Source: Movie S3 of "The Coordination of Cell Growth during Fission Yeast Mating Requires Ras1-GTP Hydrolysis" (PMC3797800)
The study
The authors ask how switching off the small GTPase Ras1 matters when fission yeast (Schizosaccharomyces pombe) responds to mating pheromone. They compare wild type with cells lacking Gap1, the predicted Ras1 GTPase-activating protein, and with cells carrying Ras1 mutations.

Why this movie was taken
It is one of a set of four movies filmed in the same way, one per strain. Here the normal ras1 gene is replaced by Ras1 G17V, the equivalent of the human Ras G12V change, which is predicted to prevent interaction with GAPs. The strain background also lacks cyr1, so cells can respond to pheromone without starvation and divide at a smaller size. Cells sit on minimal-medium agarose containing 10 µM pheromone at 29°C. Single-panel bright field, no fluorescent marker. Images were taken every 15 min; playback is 5 frames per second. There is no printed clock or scale bar, and the delay between adding pheromone and the first frame is not stated.

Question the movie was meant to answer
How do the shape, growth and condition of Ras1 G17V cells change over time in pheromone?

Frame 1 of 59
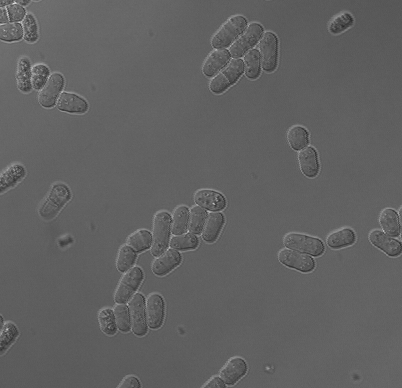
These fission yeast are still in vegetative form: short, round-ended rods, several divided by a septum and others lying as recently separated sisters, with no clear mating projection. Their stubbiness fits the cyr1 deletion, which removes adenylate cyclase and so cAMP. With that starvation signal mimicked, the cells can respond to pheromone while nutrients remain.

In other work, pheromone binding to its receptor activates a G protein, and Ras1 at the membrane then helps drive two outputs. One is the Byr2–Byr1–Spk1 MAP kinase cascade, which switches on mating genes and supports G1 arrest. The other is Scd1 and Cdc42, which focus actin and wall growth at one site to form a shmoo. Gap1 normally speeds GTP hydrolysis and returns Ras1 to its off state. The G17V protein should resist this and stay GTP-loaded, so the movie tests whether growth stays controlled and cells stay healthy when Ras1 cannot be switched off.

Most cells have smooth cytoplasm and intact outlines, but a minority are already coarsely granular, probably stressed or dead. Because the time since pheromone addition is unknown, this frame cannot say whether pheromone caused that. The septa show recent division, not that cells are still cycling.

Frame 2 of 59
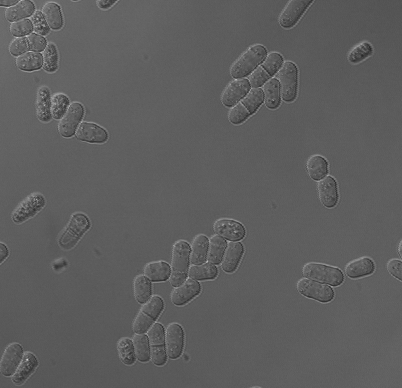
Some Ras1 G17V cells are still finishing division 15 minutes later, which the first frame could not settle. A long cell at the lower end of the central chain and another in the upper cluster had no visible septum before, and each now has a complete cross-wall. A chain cell with only a faint septum now has a sharp one, while a long neighbour shows a fainter line that may be a new septum.

In other work, an actomyosin ring tightens after mitosis while wall synthases build the septum behind it. These cells had therefore probably entered mitosis before or early in the recording. Pheromone arrest acts in G1, so cells already past that point would be expected to complete this division, and these septa do not show that arrest has failed.

No cell yet has a clear projection, so any polarity response is not visible in shape. The granular cells remain granular, with no obvious spread to their smooth neighbours.

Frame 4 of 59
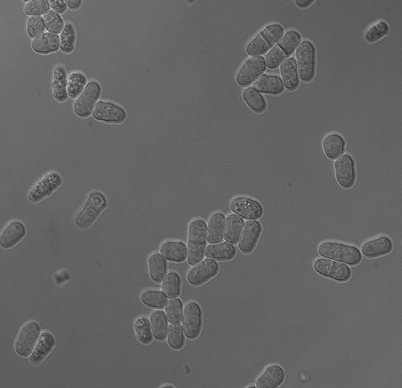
Ras1 G17V cells are still completing division, and some are now separating. In the central chain, a septated cell split within 15 minutes, and by 30 minutes its daughters had swung almost to right angles. A septated cell in the upper cluster also split and hinged, and the lower chain pair now narrows at its septum. In other work, the glucanases Eng1 and Agn1 digest the septum and nearby wall, and turgor then bulges the new ends outward. Release that begins on one side would explain the hinging.

Fresh septa cross a large upper-cluster cell and one of the paired cells to the right of the chain. These cells were probably already in G2 or mitosis when filming began, so a G1 arrest could still follow. The long chain cell's new line lies nearer its middle than the earlier faint one, which was therefore probably not a septum.

No cell has a convincing projection, and the granular cells look unchanged.

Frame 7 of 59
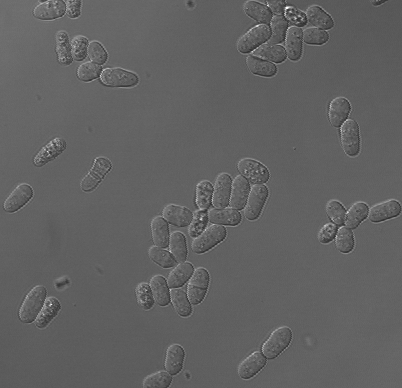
Some Ras1 G17V cells now collapse soon after dividing. The long central chain cell came apart at its septum, with both daughters still smooth, but 15 minutes later both are shrunken and coarsely granular. One daughter of the lower cell in the pair to the chain's right, and one small cell in the upper cluster, also collapsed in that step. Their probable sisters stay smooth, so the failure is not synchronized between sisters.

So granular cells can arise during pheromone exposure. The abrupt change fits loss of turgor, perhaps through a breach in the wall. Separation exposes newly built end wall, and persistent Ras1–Cdc42 signalling might weaken or mistarget wall assembly there, but no rupture site is visible. Another cause, with timing coincidental to division, remains possible, and shrinkage alone does not show that these cells are dead.

Other cells keep elongating and dividing: a fresh septum crosses the lower chain's large cell, and a cell in the upper-left group has split. These may still be cells already committed to division. None has a clear mating projection, so these collapses precede visible shmooing.

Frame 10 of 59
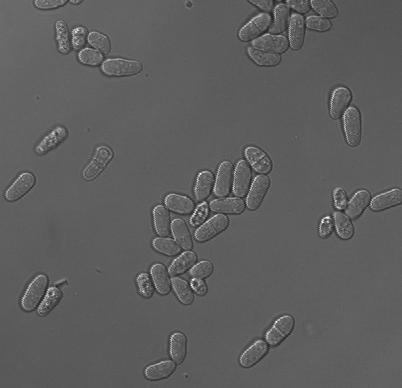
Some collapsed Ras1 G17V cells recover, so the shrunken, granular state is not necessarily death. One of the two central-chain sisters that collapsed earlier is smooth and full again within 15 minutes, while the other keeps shrinking. A cell of the bottom pair and a small upper-cluster cell also shrink and turn granular, stay so for about 15 minutes, then refill. Neighbours stay smooth, so a focus change does not explain this.

The reversal fits a transient leak or turgor loss: water leaves, the cytoplasm condenses, and the cell probably reseals and rebuilds pressure. Failure to reseal would explain the collapsed cells that persist. These include one daughter of the lower chain's septated cell, granular by the first image after splitting, which again links risk to separation.

New septa cross a central-chain cell and the lower-right cell, both intact, so late divisions continue. One upper-left cell lengthens and tapers, possibly early polarized growth, but no projection is convincing.

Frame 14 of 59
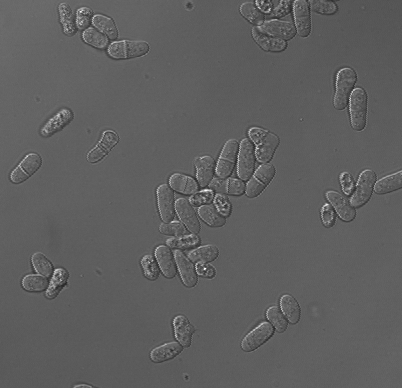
Ras1 G17V cells are now failing at their flanks as well as after division. The upper cell of the bottom pair pushes out a small side bump; 15 minutes later it is shrunken and granular, with material at the bump. This probably marks the rupture site and supports locally weak wall, perhaps where misplaced Cdc42-driven growth thinned it. A lower central-chain cell also collapses more than two hours after its own birth and without a septum, so separation is not the only trigger. It still carries risk: one daughter of a septated chain cell collapses about 30 minutes after the split, while its sister stays smooth. Elsewhere, an upper-left cell, an upper-cluster cell and a notched chain cell dip and refill.

Growth is becoming irregular. The topmost chain cell, already granular at the start, swells into a shouldered end and now shows only a stub of the septum that crossed it an hour earlier. One of the upper-right pair becomes pin-shaped, but neither has a clear shmoo tip.

New septa cross several chain cells, the isolated left cell and the tapered upper-left cell, so that taper did not signal arrest. About three hours in, G1 arrest is evidently not yet universal, though these cells may have already passed G1 when pheromone began acting.

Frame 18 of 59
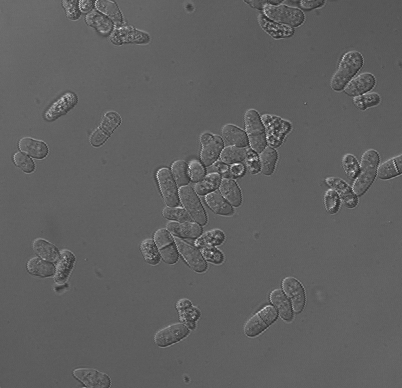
Repair in Ras1 G17V cells is proving temporary, and lysis is overtaking it. The bottom-pair cell that failed at its side bump refills within 15 minutes and bulges there, then collapses again 30 minutes later into a lumpy remnant. It probably resealed but could not hold turgor at a wall that was still weak. In the lower-left trio, the two daughters beside the long-granular cell each dip and refill, as do two chain cells.

Separation remains hazardous: both daughters of one chain cell shrink to small bodies, and one daughter each from another chain cell and the upper-right pair collapses. However, the upper-left septated cell fails before splitting, and several non-dividing cells also collapse, including the large shouldered one.

Survivors keep swelling: one chain cell is now bilobed, suggesting unfocused growth, and none has a clear shmoo tip. New septa about four hours in, in the lower chain, in the smooth cell beside the shouldered remnant and in the lower-right cell, show division still continuing.

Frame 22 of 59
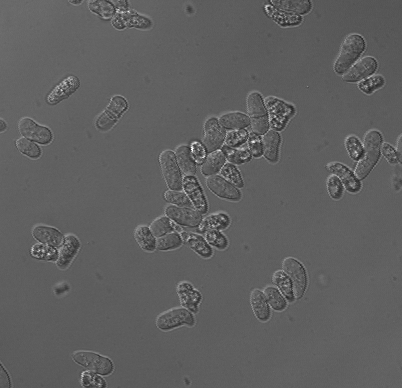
Lysis of Ras1 G17V cells now outpaces repair, and most new collapses strike cells that are not dividing. The long cell in mid-chain, two chain cells above it, one of the lower-left trio and one in the lower-right group shrink within the first 15 minutes and stay granular for the rest of the hour. The tapered lower-chain cell fails last. Some cells still recover: a granular chain cell refills, and one daughter of the split lower-chain cell dips, then refills.

Separation has mixed outcomes. Both lower-right daughters remain smooth, while the far-right septated cell comes apart and its visible daughter is already granular in the first image afterwards. No clear new septum appears, which could mean slowing division or G1 arrest, but few intact cells remain to judge. The smooth cell beside the shouldered remnant keeps its cross-line without separating.

Surviving cells grow off-axis. The intact bottom-pair cell gains a side shoulder and a left-hand cell becomes lobed, probably because Cdc42 activity is poorly focused.

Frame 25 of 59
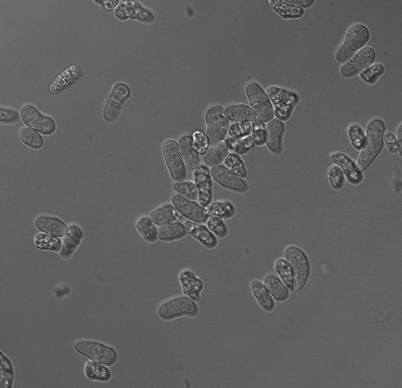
Ras1 G17V cells are collapsing more slowly now, but few that have collapsed show signs of repair. Over 45 minutes the clear new failures are an upper-left cell that had refilled earlier and now collapses again, one small, non-dividing chain cell beside the long granular one, and a cell at the lower-left edge of the field; the last two turn granular only in the final 15 minutes. Most collapsed cells stay condensed, so their loss of turgor is probably now lethal. The slowdown may mean that the most vulnerable cells have already failed, leaving fewer to lyse.

Survivors are still adding wall, but unevenly. The large lower-right cell bows outward along one flank, the bottom-pair cell broadens at its shoulder, and the upper-right cell becomes more pear-shaped. Two chain cells extend narrower ends, which could be weak polarized growth, though neither is a convincing shmoo. This mixture fits active but poorly focused Cdc42.

No new septum is clear, and the already septated uppermost smooth chain cell remains unseparated about two hours after its line appeared. Division may be slowing, although G1 arrest cannot be read directly.

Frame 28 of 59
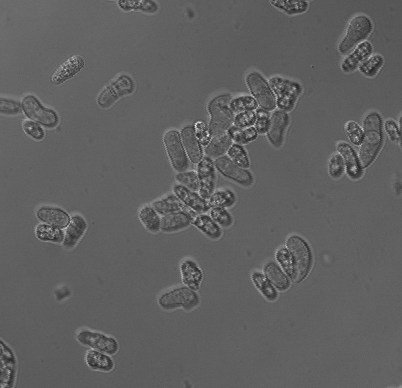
Lysis of Ras1 G17V cells has picked up again after a lull, so the most vulnerable cells had not all gone. In the first 15 minutes, an upper-chain cell, the middle cell of the upper-right group and the outermost lower-right cell collapse. An elongated lower-chain cell and a small cell in the far-left group follow. The upper of two broad sister cells at the chain's lower end also turns granular, and the bottom-left cell fails last. None has refilled by the end of this interval, so repair is at least slower than loss.

Division looks stalled rather than active. The uppermost smooth chain cell still carries the cross-line it gained about four hours into the movie and has not come apart, and no new septum is clear. A pale, doubly septated cell lying alone to the left has neither grown nor separated since the first frame; it is probably a dead shell and says nothing about division here.

Growth remains misdirected. The intact bottom-pair cell turns its shoulder into a blunt side lobe, and a large upper-chain cell broadens and curves toward its collapsed neighbour. Both suggest active Cdc42 that is weakly confined; reduced resistance from the shrunken neighbour could also shape the second.

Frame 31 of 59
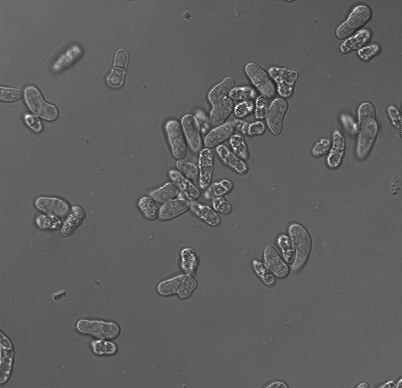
Repair of Ras1 G17V cells still works. The bottom-left cell and the upper of the two broad lower-chain cells, both granular 45 minutes ago, are smooth and full again within 15 minutes, although the elongated cell beside the latter stays collapsed. The large crescent-shaped cell at lower right turns granular and then clears within 15 minutes. These fast reversals again fit a leak that reseals, letting turgor return. They spare only some cells: the smooth, narrow-ended chain cell collapses in the first 15 minutes and stays condensed, and the older shrunken cells do not refill.

Survivors keep adding wall in the wrong places. The bottom-pair cell enlarges its side lobe, the far-left cell bends into an elbow, and the curved upper-chain cell lengthens above a waist. Active growth sites are probably moving or competing, rather than settling into one shmoo tip.

Round, sharply edged bodies now appear inside several full cells, including the outermost left-hand chain cell, the pear-shaped upper-right cell and the long right-hand cell. They are probably enlarged vacuoles, although no vacuole marker is imaged. The uppermost smooth chain cell keeps its cross-line without splitting.

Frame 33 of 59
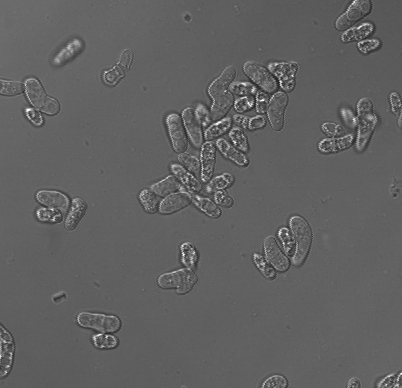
Repair is holding in several Ras1 G17V cells, while lysis still claims intact ones. The refilled bottom-left, broad lower-chain and crescent-shaped lower-right cells stay smooth for the full 30 minutes, so their walls carry turgor for now. In contrast, a smooth non-dividing cell in mid-chain shrinks and turns granular in the first 15 minutes and has not refilled. Bordering cells stay smooth, so each failure still looks cell-autonomous.

Survivors keep growing from secondary sites. The long right-hand cell becomes angular as one flank bulges outward beside its round inner body, with a notch forming above it. The far-left cell's side lobe is more sharply set off from its body, and the curved upper-chain cell extends its free end. This fits Ras1-GTP sustaining Cdc42 activity without one stable focus, although local yielding of weak wall could also make the flank bulge. The probable vacuoles persist, stacked along the outermost left-hand chain cell.

The pale septated shell at upper left flexes at its cross-walls. It has not grown since the start, so this is probably passive hinging of a dead body rather than late separation.

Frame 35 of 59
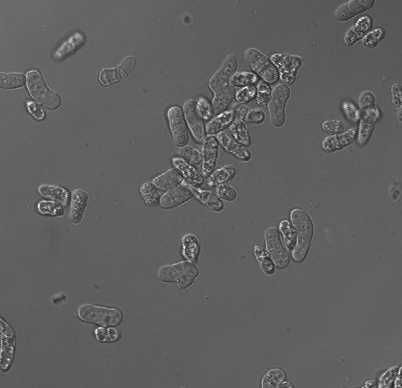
The walls of the surviving Ras1 G17V cells still both grow and fail. In the left-hand trio, the last smooth cell shrinks within 15 minutes and is coarsely granular 15 minutes later. It was neither septated nor separating, so this again points to a wall weakened during growth rather than at division. The three cells that resealed earlier still look smooth, and no long-collapsed cell clearly refills.

Survivors keep adding wall. The chain's right-hand cell lengthens into a narrower, slightly bent end, and the curved upper-chain cell extends further from its waist. The bottom-pair cell deepens the cleft beside its side lobe, and the right-hand cell's flank becomes more pointed. The first two could be weak polarized growth, but none is a convincing shmoo. Competing or wandering Cdc42 sites driven by persistent Ras1-GTP remain the likely cause, though Cdc42 is not imaged.

The uppermost smooth chain cell keeps its cross-line, now more than four hours old, without splitting. No other cell separates in this interval, so completed separation is now rare.

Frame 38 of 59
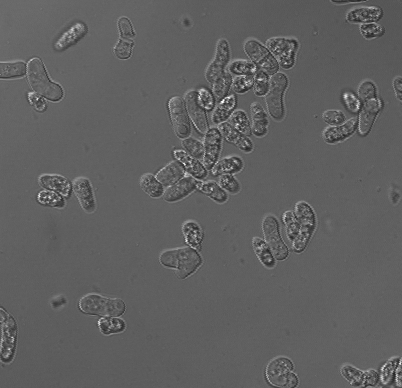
Repair in Ras1 G17V cells can last over an hour and still fail. The crescent-shaped lower-right cell, smooth since its earlier recovery, shrinks and turns granular in the second 15 minutes and stays so. Its wall probably stayed weak, or continued misplaced growth opened a new weak point.

The curved upper-chain cell then condenses in the last 15 minutes, after hours of lengthening and broadening. Losing one of the most actively reshaped survivors fits unfocused growth outrunning wall reinforcement, though the rupture site is not visible. A boundary near its waist is now clearer and could be a septum.

The bottom-left and broad lower-chain cells remain full. The former becomes waisted, with a rounded end, and the bottom-pair cell's side lobe turns pointed; neither forms a clear shmoo. The uppermost smooth chain cell keeps its cross-line without splitting.

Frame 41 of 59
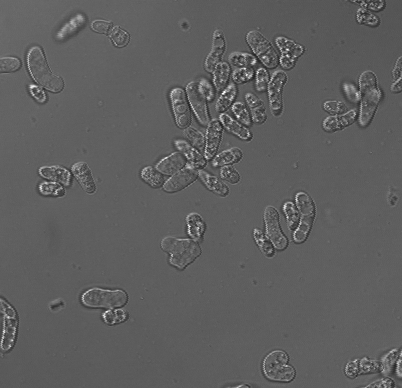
The curved upper-chain Ras1 G17V cell now cycles between leaking and resealing, and the balance across the field still tips toward collapse. That cell narrows further, refills smoothly by 30 minutes, then shrinks again. The smooth neighbour in the lower-right group dips at 15 minutes and largely recovers. The crescent-shaped cell stays condensed and narrows at a waist, its contents resolving into large, clear rounded compartments that are probably swollen vacuoles. Repair therefore restores turgor in some cells, but probably leaves or reloads the same weak wall.

The chain's right-hand cell, with the narrowed, bent end, collapses by 30 minutes and stays granular, so possible weak polarized growth did not protect it. The uppermost cross-lined chain cell keeps its full outline and has not split; its coarser texture at the end comes with sharper focus. The curved cell's waist now separates two condensed bodies, strengthening the case for a septum there.

The outermost left-hand chain cell stays full but shows two sharply outlined round bodies, probably enlarged vacuoles. Other smooth cells still look misshapen: the bottom-pair cell's lobe becomes squarer and more angular, and the far-left cell's lobe is set off by a sharper neck. This fits continued unfocused growth, perhaps with local wall yielding; none forms a clear shmoo.

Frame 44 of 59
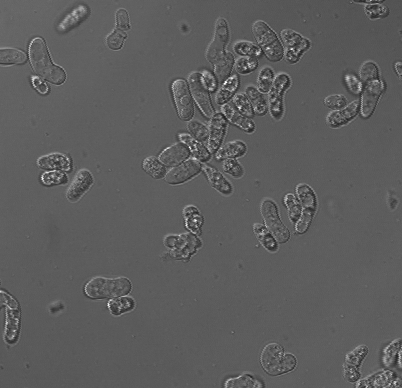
One of the most misshapen surviving Ras1 G17V cells has now lysed. The bottom-pair cell, which had built its side lobe over many hours, stays full for 30 minutes and then collapses within the last 15 minutes into a shrunken, granular body. Faint material lies just outside its lower edge, probably spilled contents, so a burst wall is more likely than slow shrinkage. Loss of this lobed cell again fits persistent Ras1-GTP driving wall growth faster than the wall is reinforced, although no site of Cdc42 activity is visible.

The curved upper-chain cell does the opposite: its upper body is smooth and full within 15 minutes, the lower body follows 15 minutes later, and both stay full. This staggered refilling suggests that two sealed compartments control turgor separately, strengthening the case for a septum at the waist.

The right-hand cell keeps the notch and boundary in its upper third that have been visible for more than two hours. The boundary arches over its round inner body, so it could be a vacuole edge or an overlapping lobe as well as an off-centre septum. The far-left cell remains smooth and elbowed, with no clear shmoo.

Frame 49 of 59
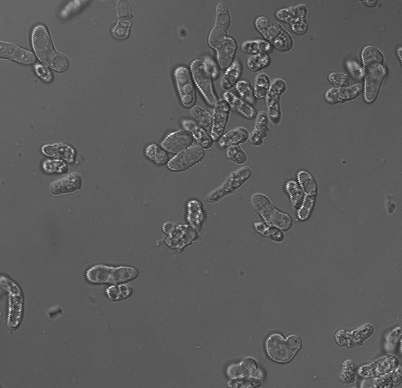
Turgor still fails suddenly in Ras1 G17V cells after periods of growth. The bottom-left cell lengthens smoothly for about an hour, then narrows along its whole length, darkens internally and becomes more sharply waisted within 15 minutes. This suggests early leakage, though sharper focus exaggerates the texture and the cell might refill. No other full cell clearly collapses over the 75 minutes. The uppermost cross-lined chain cell turns as its neighbours shift but keeps its width, and its cross-boundary remains; a bright body in its lower half makes it look coarse.

Other repairs hold. Both bodies of the curved upper-chain cell stay full for the whole 75 minutes and bend at a deep waist, consistent with sealed, septated compartments. The right-hand cell's off-centre boundary persists, and its upper end begins to swell unevenly, so growth or wall yielding continues there.

The heart-shaped lower-right cell and elbowed far-left cell stay smooth but form no clear shmoo. The tapered chain cell swinging free is already condensed, so its movement is probably passive.

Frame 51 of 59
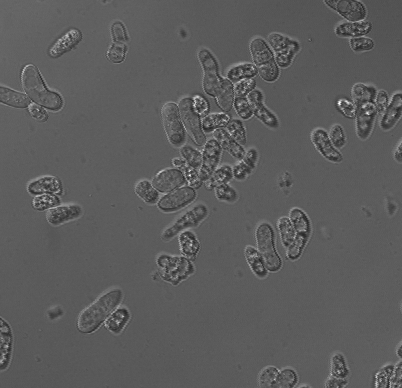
The bottom-left Ras1 G17V cell has resealed again. It is full and smooth within 15 minutes and remains so, with its waist largely filled out by the end. This supports the earlier reading of a leak, and suggests the sharpened waist in the last note came mainly from deflation rather than growth. The uppermost cross-lined chain cell keeps its outline, and its cross-boundary is distinct by the end without any split, so a septum remains likely but separation is stalled.

The right-hand cell swells at its upper end into two uneven bumps during the first 15 minutes, then narrows and turns granular along its length in the next 15. Focus changes in that step, but the curved upper-chain cell and far-left elbowed cell stay smooth, so this is probably real turgor loss. It had spent hours bulging at its flank, and failure just after a fresh bulge again fits wall weakened by misplaced growth.

The chain's condensed cells compact in the same step in which the whole field jumps, so their rearrangement is probably passive or caused by a disturbance of the sample. No clear shmoo has formed.

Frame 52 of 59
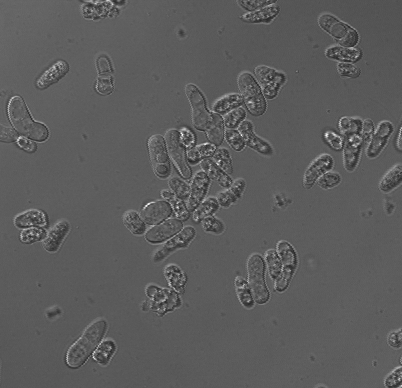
The remaining full Ras1 G17V cells mostly hold turgor over these 15 minutes, and no clear new rupture or recovery occurs. The bottom-left cell, both bodies of the curved upper-chain cell, the elongated far-left cell with its elbow and the two broad lower-chain cells stay smooth and full, so their walls currently withstand internal pressure. The right-hand cell stays narrow and granular, which strengthens the view that it lost turgor rather than just focus.

The uppermost cross-lined chain cell is less settled: its lower half is coarser and its boundary less distinct, but its outline has not shrunk, so a new leak is not shown.

The outermost left-hand chain cell still holds two sharply outlined round bodies that have been clear for more than two and a half hours, and a similar large one fills much of the pear-shaped upper-right cell. They are probably enlarged vacuoles. Their persistence in cells that stay full shows that such bodies do not by themselves mean imminent collapse.

The granular left-trio cell swings away from its neighbours, probably passively. No shmoo has formed.

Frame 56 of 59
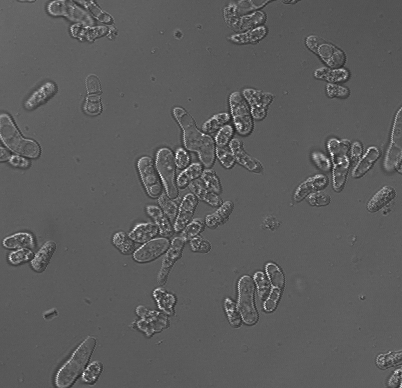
Turgor failure still strikes Ras1 G17V cells that had looked stable. The upper of the two broad lower-chain cells stays smooth for 15 minutes, then becomes shrunken and coarsely granular by 30 minutes and does not refill over the next half hour. It had no visible septum, and its touching neighbour stays smooth, so this again fits local wall failure within one cell rather than damage at division.

Other survivors keep reshaping while full. The curved upper-chain cell broadens through its middle while its free end remains a narrow, blunt neck. Its two bodies now look continuous, with no distinct boundary, so my earlier case for a complete septum there is weakened. Beside the vacuole-bearing left-hand chain cell, its inner neighbour becomes more club-shaped, with a broad head and a narrow neck, and the bottom-left cell tapers toward one end. Persistent Ras1-GTP could be sustaining growth here without confining it, although yielding wall would also broaden cells. These narrowed ends suggest some polarity, but none is a convincing shmoo.

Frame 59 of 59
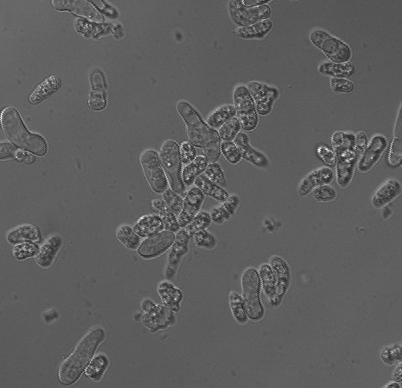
No full Ras1 G17V cell clearly fails or recovers in the last 45 minutes, about 14.5 hours in. The waisted cell at the right of the lower-right group is the old crescent-shaped cell, condensed since about 9 hours. Between 15 and 30 minutes its large clear compartments give way to coarse granules, partly because focus softens; if real, this is late breakdown of an already failed cell. Its large neighbour stays smooth.

Only about ten full cells remain, including the far-left elbowed, bottom-left and curved upper-chain cells. A faint line reappears low in the last, so its septum is unresolved. The uppermost chain cell remains granular and unsplit, more than ten hours after its cross-line appeared.

Overall, the strain grew unevenly, formed probable large vacuoles, leaked, sometimes resealed and mostly collapsed, without a convincing shmoo. In other work, Ras1 G17V gives prolonged Cdc42 signalling and excessively elongated shmoos while MAP kinase activity still declines [PMC13108886], and without Gap1 active Ras1 spreads around the cortex instead of forming a patch [PMC6070293]. Unfocused Cdc42 and weak wall therefore remain a plausible explanation, but neither is imaged here. Comparison with wild type and gap1-deleted cells is needed to separate it from effects of the cyr1 background or prolonged pheromone exposure.

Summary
In other work, pheromone-activated Ras1 drives both the mating MAP kinase cascade and Cdc42-directed growth, and GAP-stimulated GTP hydrolysis ends the signal. Ras1 G17V is predicted to stay GTP-loaded. The cells began as short rods, several of them septated, and kept completing divisions, with new septa still clear at about 4 h. From about 1.5 h, some cells abruptly shrank and turned granular, first just after separation and by 3.25 h also without dividing. Some refilled within 15–30 minutes, which suggests leaks that resealed, but many failed again. By 5.25 h collapse outpaced recovery. Survivors enlarged into lobed, elbowed, waisted or club-shaped cells, clear at 7.5 h and 10.75 h, some with narrow necks but without a convincing shmoo. Several full cells gained large round bodies, probably vacuoles, from about 7 h. Late failures included the lobed bottom-pair cell at 10.75 h, the long right-hand cell at 12.5 h and a broad lower-chain cell at 13.25 h. By 14.5 h about ten full cells remained among many condensed ones. Poorly confined Cdc42 activity outrunning wall reinforcement is a plausible cause, but neither was imaged here.

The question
Ras1 G17V cells grew unevenly, lost their rod shape without forming a clear shmoo, and mostly collapsed, probably through wall failure and turgor loss. The movie answers this descriptive question clearly for this field: frame 1 shows mostly smooth rods, frames 7–22 show collapse spreading and partly reversing, frames 31 and 44 show misshapen survivors and further lysis, and frame 59 shows the depleted population. Companion movies of the same study help with specificity: the few wild-type cells filmed elongate mainly from one end for about 10 h without collapsing, whereas *gap1*-deleted cells also become lobed, vacuolated and condensed. The cause is answered only partly. A few cells were granular at the start, pheromone timing is unknown, and there is no pheromone-free control here. This movie cannot show Ras1 activity, G1 arrest or wall defects directly.

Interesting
First, collapse is often reversible. Cells refilled at 2.25 h and 7 h while neighbours stayed smooth, so leaks probably reseal. In the companion Ras1 G17V movie with the CRIB–GFP Cdc42 reporter, some cells likewise turn mottled and then recover. I am fairly confident of the recovery, less so of the mechanism. Propidium iodide imaging with a plasma-membrane marker could detect leaks; sorbitol should reduce collapse if turgor bursts weak walls, and wall-integrity pathway mutants should recover less.

Second, early collapse often followed separation, sometimes in only one sister, and in the reporter movie a septated cell also gives way to two condensed daughters. New end wall may be vulnerable, or Cdc42 activity may be shared unequally. Confidence is moderate, because many non-dividing cells also failed. A different possibility is mistimed wall digestion: in mating cells, enzymes for fusion are normally focused at one site, and inappropriate digestion would cause lysis [PMC9671092]. Imaging CRIB–GFP, Bgs4, a fusion-focus marker such as Fus1 and wall dye through division, and scoring old and new ends, would test these.

Third, the uppermost chain cell gained a cross-line at about 4 h and had not split by 14.5 h, although earlier septated cells came apart within about an hour. Separation may stall in pheromone, or damage may block it; confidence is low, from one cell. Wall dye, a nuclear marker and Eng1/Agn1 reporters would distinguish these.

